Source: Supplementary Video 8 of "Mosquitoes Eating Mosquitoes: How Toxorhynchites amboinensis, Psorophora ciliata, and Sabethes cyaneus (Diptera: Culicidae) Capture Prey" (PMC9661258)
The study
The authors use high-speed filming through a microscope or macro lens to compare how the larvae of three predatory mosquito species capture other mosquito larvae.

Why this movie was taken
It is one of three films of Tx. amboinensis. A last-instar (L4) predator, with dark red-brown head, lies in water in a well slide. A live L4 Aedes larva (pale; Ae. aegypti in the paper's figures) is held by its anal papillae in fine forceps and presented to it. Single colour view on 16 mm film, with no stain or fluorescent marker. The label gives 340 frames per second (about 2.9 ms per camera frame), playback slowed to 50%, and 2x; the Methods state 0.75x magnification. No clock or scale bar is visible in the supplied frames. Many frames in the file are repeats, so file frame number is not a direct measure of time.

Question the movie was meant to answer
How do the predator's head, mouthparts, antennae and body move during a strike at prey, and which parts touch and hold the prey?

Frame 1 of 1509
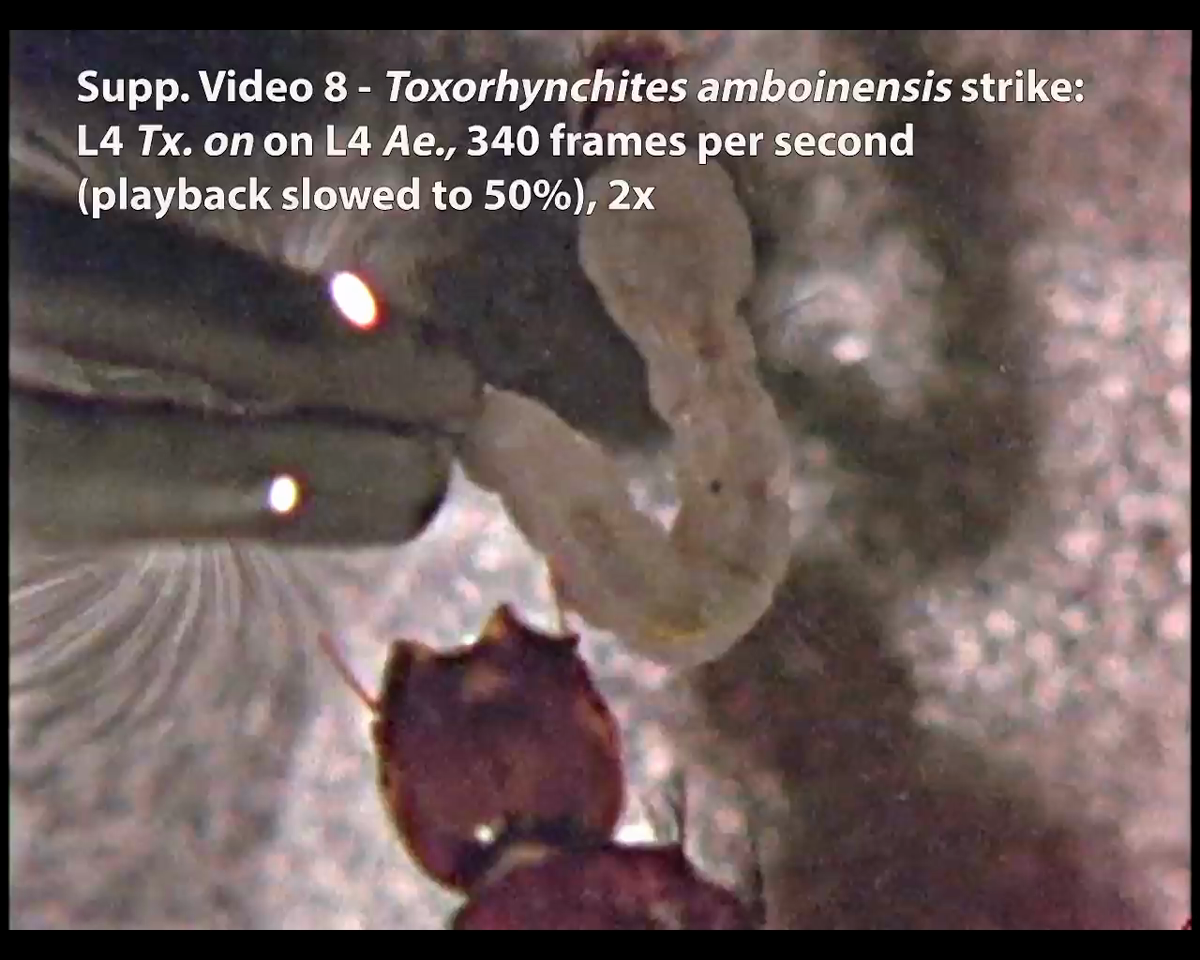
This is a predator's strike apparatus facing live prey. The Toxorhynchites larva's hard, heavily tanned head capsule carries the antennae, the mandibles and maxillae, and paired lateral palatal brushes. In filter-feeding mosquito larvae these brushes are fine and sweep particles; in Toxorhynchites they are reduced to fewer, stout, curved filaments suited to seizing prey. The head joins the thorax through a flexible neck membrane. In this genus, haemolymph pressure raised by contraction of the body is thought to push the head forward during a strike, while the brushes and jaws open. Prey touch or water movement, sensed by setae and probably the antennae, is a likely trigger. The movie tests the order of these movements and which parts make the hold.

The predator now appears poised before a strike: its head sits close against the thorax, with no long stretch of neck exposed, and no fanned brushes are visible. The front edge is jagged, but individual mouthparts cannot be separated. One antenna projects from the side of the head away from the prey. A short, thin process bridges the front corner of the head and the prey's abdomen; it meets the head further forward than the visible antenna does, so it may be a mouthpart bristle or a seta of the prey rather than the second antenna. The Aedes larva, tethered at its tail, is sharply bent, bringing its soft abdomen within striking range; one frame cannot show whether it is struggling.

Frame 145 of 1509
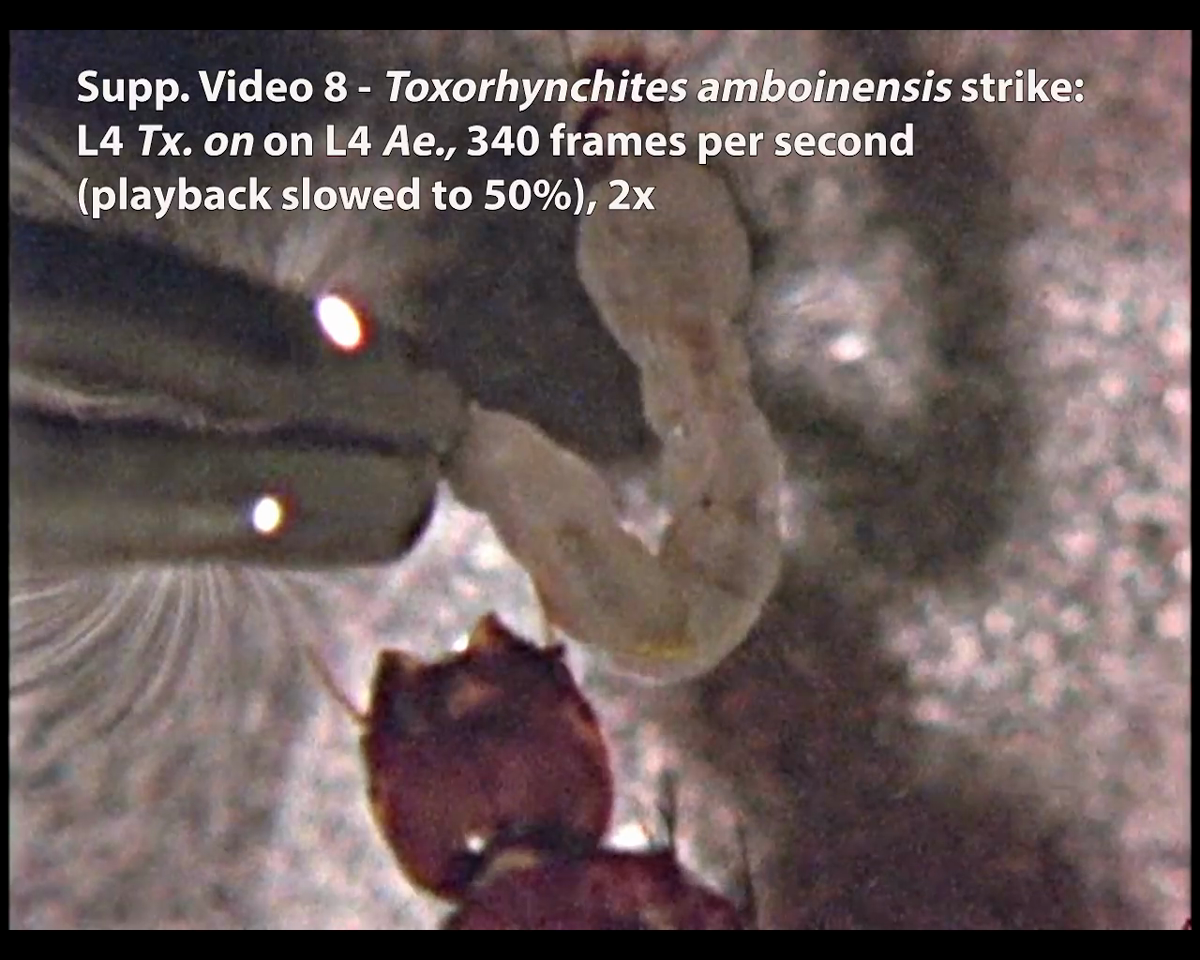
The predator is still holding its strike while the prey is brought slightly closer. The forceps carry the tethered end of the Aedes larva toward it, and the bent abdomen follows with its curve nearly unchanged, so this looks like passive displacement rather than struggling. The Toxorhynchites head also shifts back and slightly sideways, by about a twentieth of its width, moving more at the front than at the neck. The background barely moves, so this is a small real tilt, probably a gentle push through the prey or the water; a slight active adjustment is also possible.

The neck does not lengthen, and no brushes or jaws open. The gap between the head's front corner and the abdomen narrows, with the thin process still bridging it. Because that process cannot be assigned to the predator's antenna or to a prey seta, touch by the antenna is not shown. The close approach alone has not released the strike; a sudden movement or stronger deflection of sensory hairs may be needed, but this is a guess.

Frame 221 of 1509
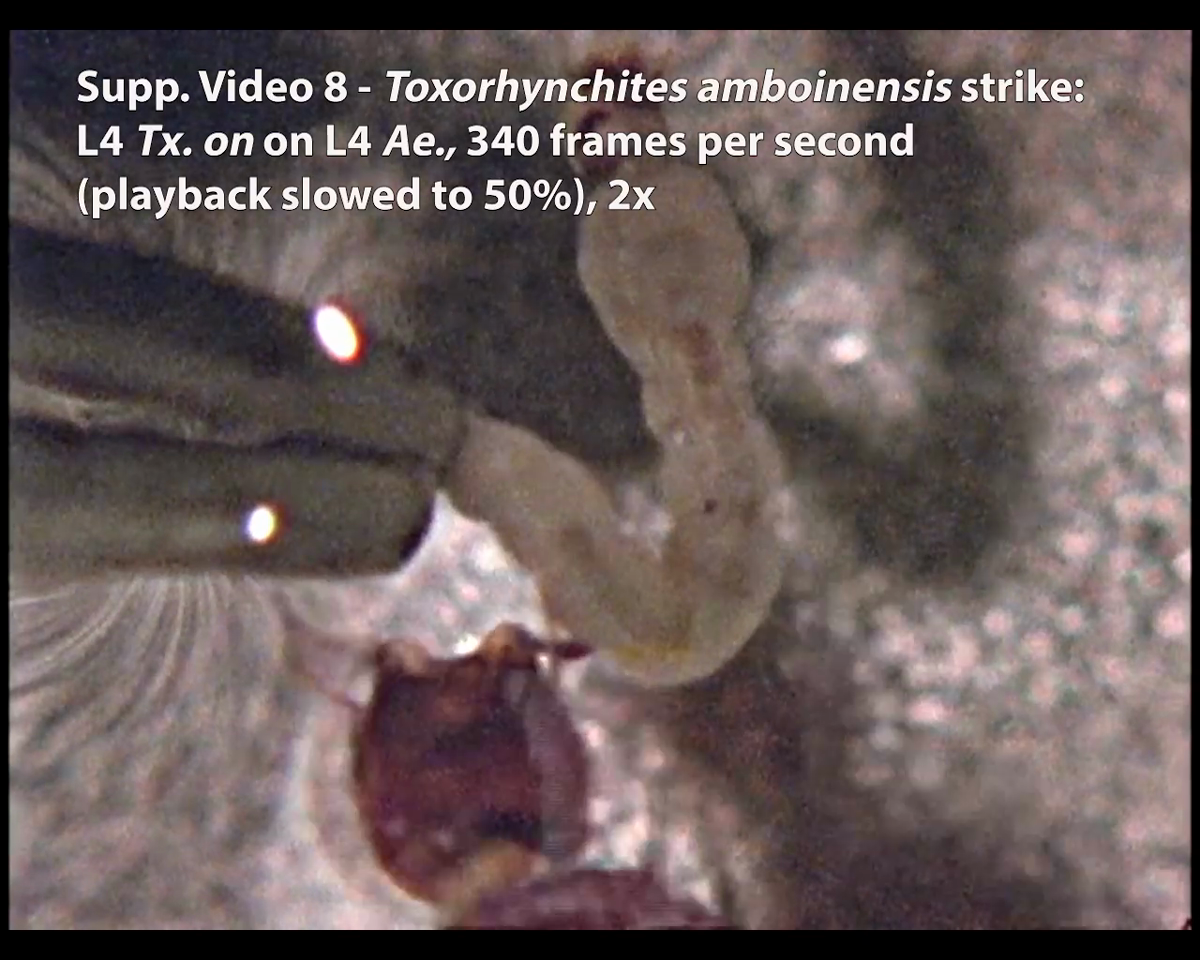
The predator has left its quiet hold and appears to be starting the strike. A dark, tapered appendage swings abruptly out from the prey-side front corner of its head, with no intermediate position seen, and its tip then stays at or very near the Aedes abdomen. Its slender, tapered form and its root at the front corner suit a lateral palatal brush with its filaments still bundled; a mandible opening sideways cannot be excluded. A separate thin process shows just behind it, where the prey-side antenna would be expected. Matching opening on the other side is unclear, but the antenna there also shifts outward.

The head turns and shifts slightly away from the prey, while the thorax draws back further, by roughly 0.15 of a head width, exposing more pale neck membrane. The head's front edge hardly retreats, so head and thorax are separating. This could be early neck extension as the body contracts and haemolymph pressure rises, but a roll or tilt of the head could look similar. The doubled head edge at the end is probably blended video frames, suggesting the head is still moving. The prey keeps its bend, so no lunge or grip is evident, and no obvious prey movement preceded the opening.

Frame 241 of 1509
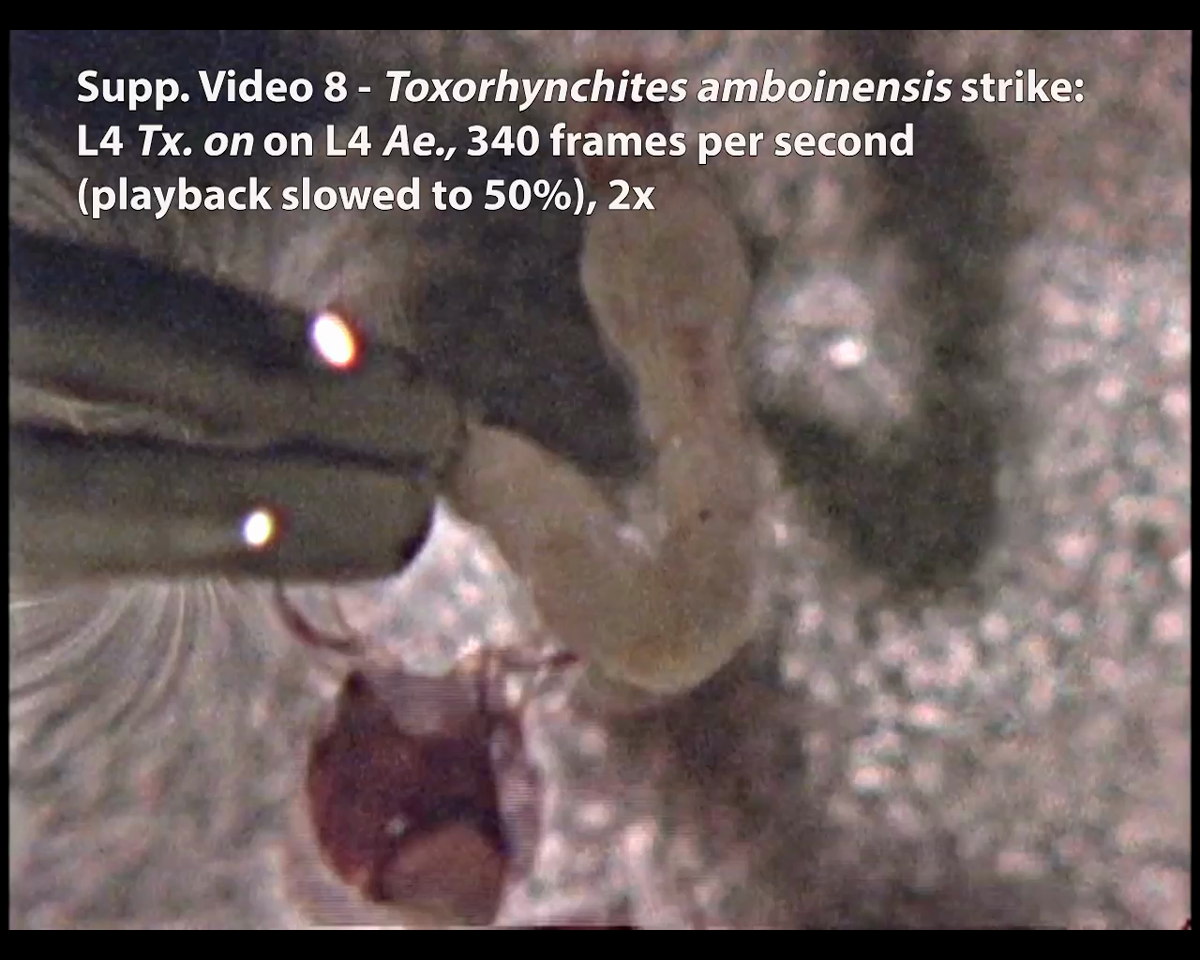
The predator is spreading its grasping parts before closing on the prey. A stout, curved appendage now swings out from the front corner away from the prey, matching the one already open beside the Aedes abdomen. This paired, slender, curved form strengthens the reading of extended lateral palatal brushes, their filaments bundled, though mandibles are not ruled out. A separate thin process on the prey side is probably the antenna, swung outward.

The head shifts sideways away from the prey while the thorax drops largely out of view, and a rounded patch of pale neck membrane shows behind the capsule. Neck membrane swelling under haemolymph pressure would explain this, as would a tilting head. The thorax retreats further than the head's front edge, so the neck region probably is lengthening. The open posture then looks unchanged, but repeated frames could mimic a pause. At the end the head's front edge and brushes blur between two positions, so motion has resumed. The prey keeps its bend and barely shifts, so no grip or pull is evident yet.

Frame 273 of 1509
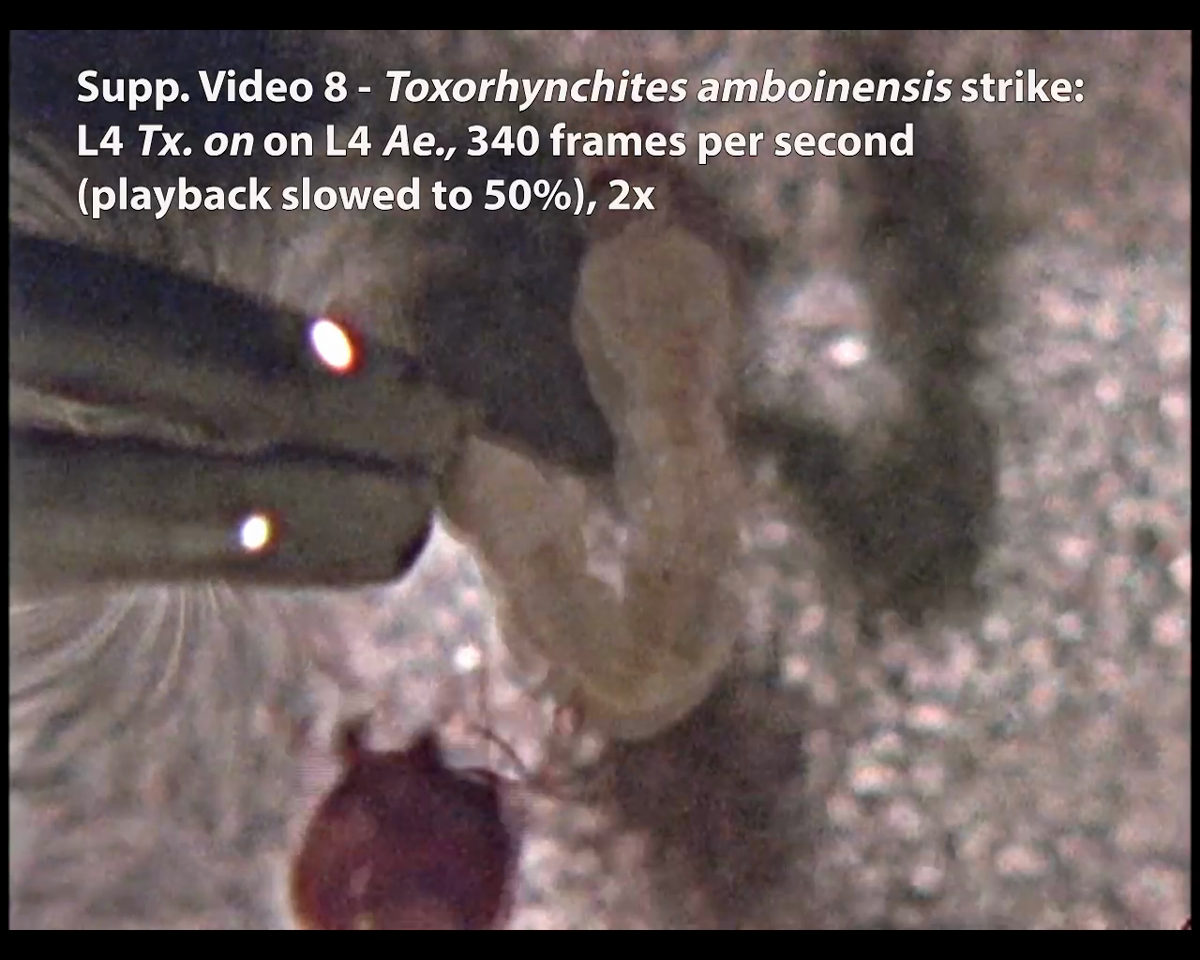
The predator draws its head back with its grasping parts spread, and the prey follows it. Each brush changes from a single curved bundle to several separate filaments, and the prey-side filaments stay at the edge of the Aedes abdomen as the head steps back. The unchanged pose that follows is probably repeated frames, not a pause. The head then withdraws again, by roughly a third of its width in all. The fold of the abdomen travels the same way, by about a tenth of a head width at the held pose and further as the second step begins, while the forceps barely move. The bend tightens and the free front of the prey shifts too. Brush filaments hooked on the abdomen and pulling it would explain this, but water drawn after the retreating head, or the prey flexing, could do so as well.

The opposite brush is clear at the held pose and then blurs at the end, so whether it moves there is uncertain.

This backward motion does not rule out neck extension: the thorax had already receded further than the head and is now out of view. The whole front of the body is probably swinging back, which need not involve any shortening of the neck.

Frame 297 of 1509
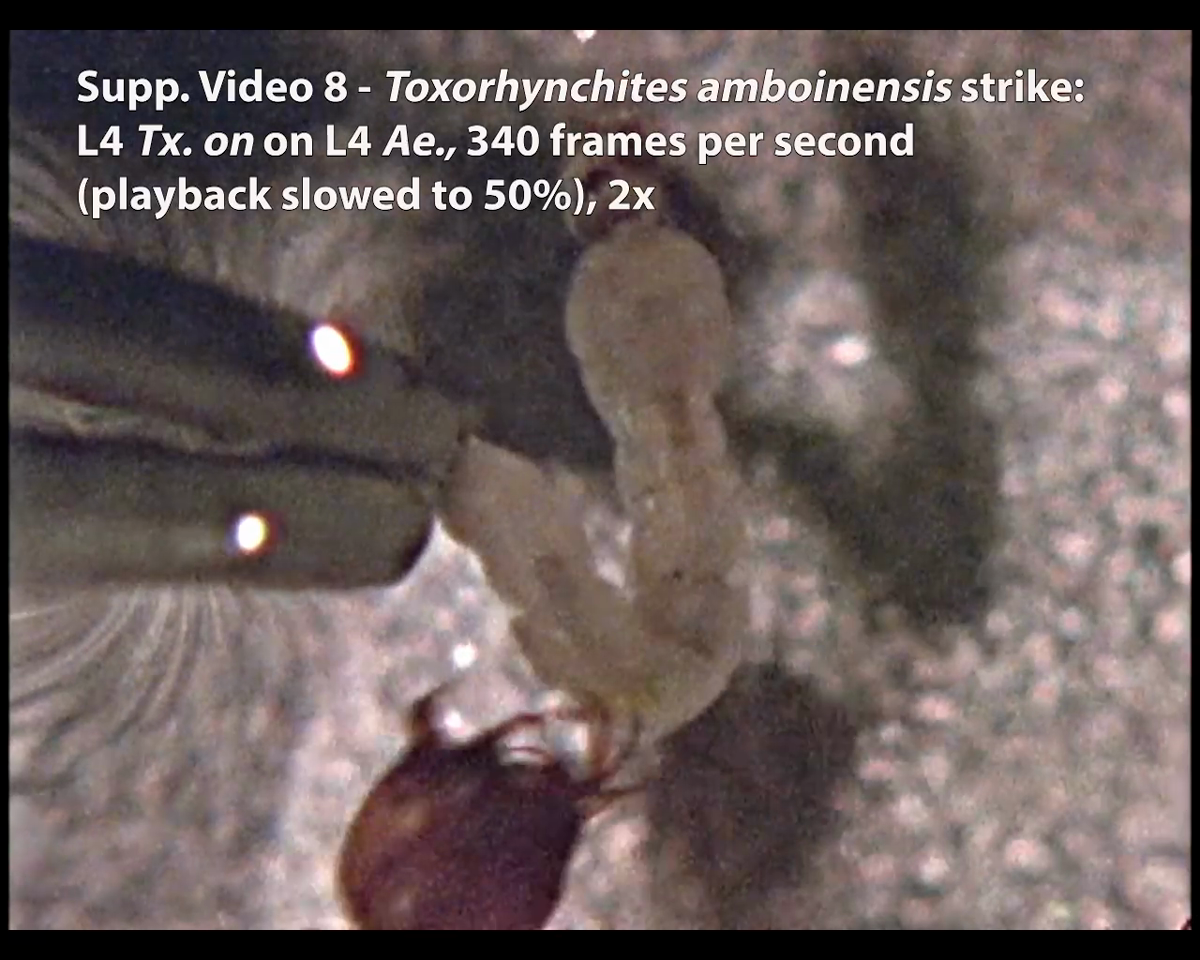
The predator now swings its head into the prey with its grasping brushes still open, which looks like the lunge itself. After finishing its withdrawal and a pose probably held by repeated frames, the capsule moves by about a quarter of its width in one step, mostly sideways and only a little forward, bringing its prey-side corner almost against the bent Aedes abdomen. Haemolymph pressure extending the neck could drive this, but the neck is out of view, so bending of the thorax is also possible.

The prey-side brush is spread as several stout, curved filaments, which arch onto or beside the abdomen like an open basket. The opposite brush stands out as a hook, so the grasping parts remain open on both sides.

The prey completes its shift toward the withdrawing head, then hardly moves as the head swings back in. It does not spring away, which fits continued contact with the filaments. A pull on the prey during the withdrawal therefore remains possible, although following water or the prey's own flexing is not excluded. Contact is likely, but jaw closure is not visible.

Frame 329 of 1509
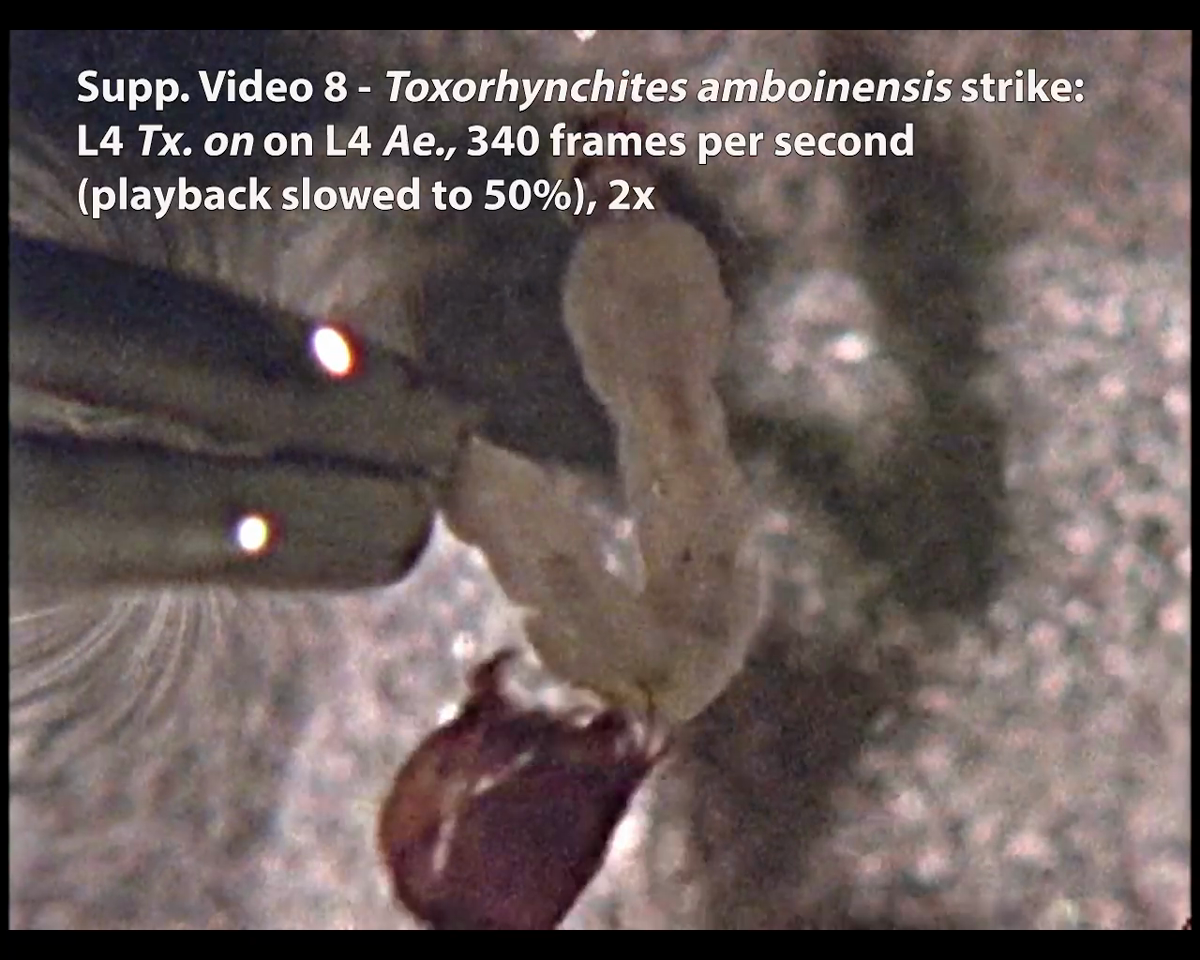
The predator has carried its lunge into contact and is probably starting to grip. After a pose most likely held by repeated frames, its head moves forward and sideways in one abrupt step, by roughly a fifth of its width or a little more. Its prey-side front corner now lies against the bent Aedes abdomen, while a narrow gap remains along the rest of the front edge. The capsule also looks narrower, and a pale streak crosses it, so the head has probably rolled as well as advanced, though the streak could be a glint.

The prey-side brush filaments no longer arch free. They have probably folded inward over the abdomen or are trapped against it, closing the space between prey and jaws. A fine dark tip lies on the prey's surface there and could be a filament or a mandible. The opposite brush still projects, so closure is incomplete or uneven.

The prey's bend sharpens and shifts slightly in the head's direction while the forceps stay still. This fits a push from the impact, though the prey flexing could contribute. Nothing yet shows piercing.

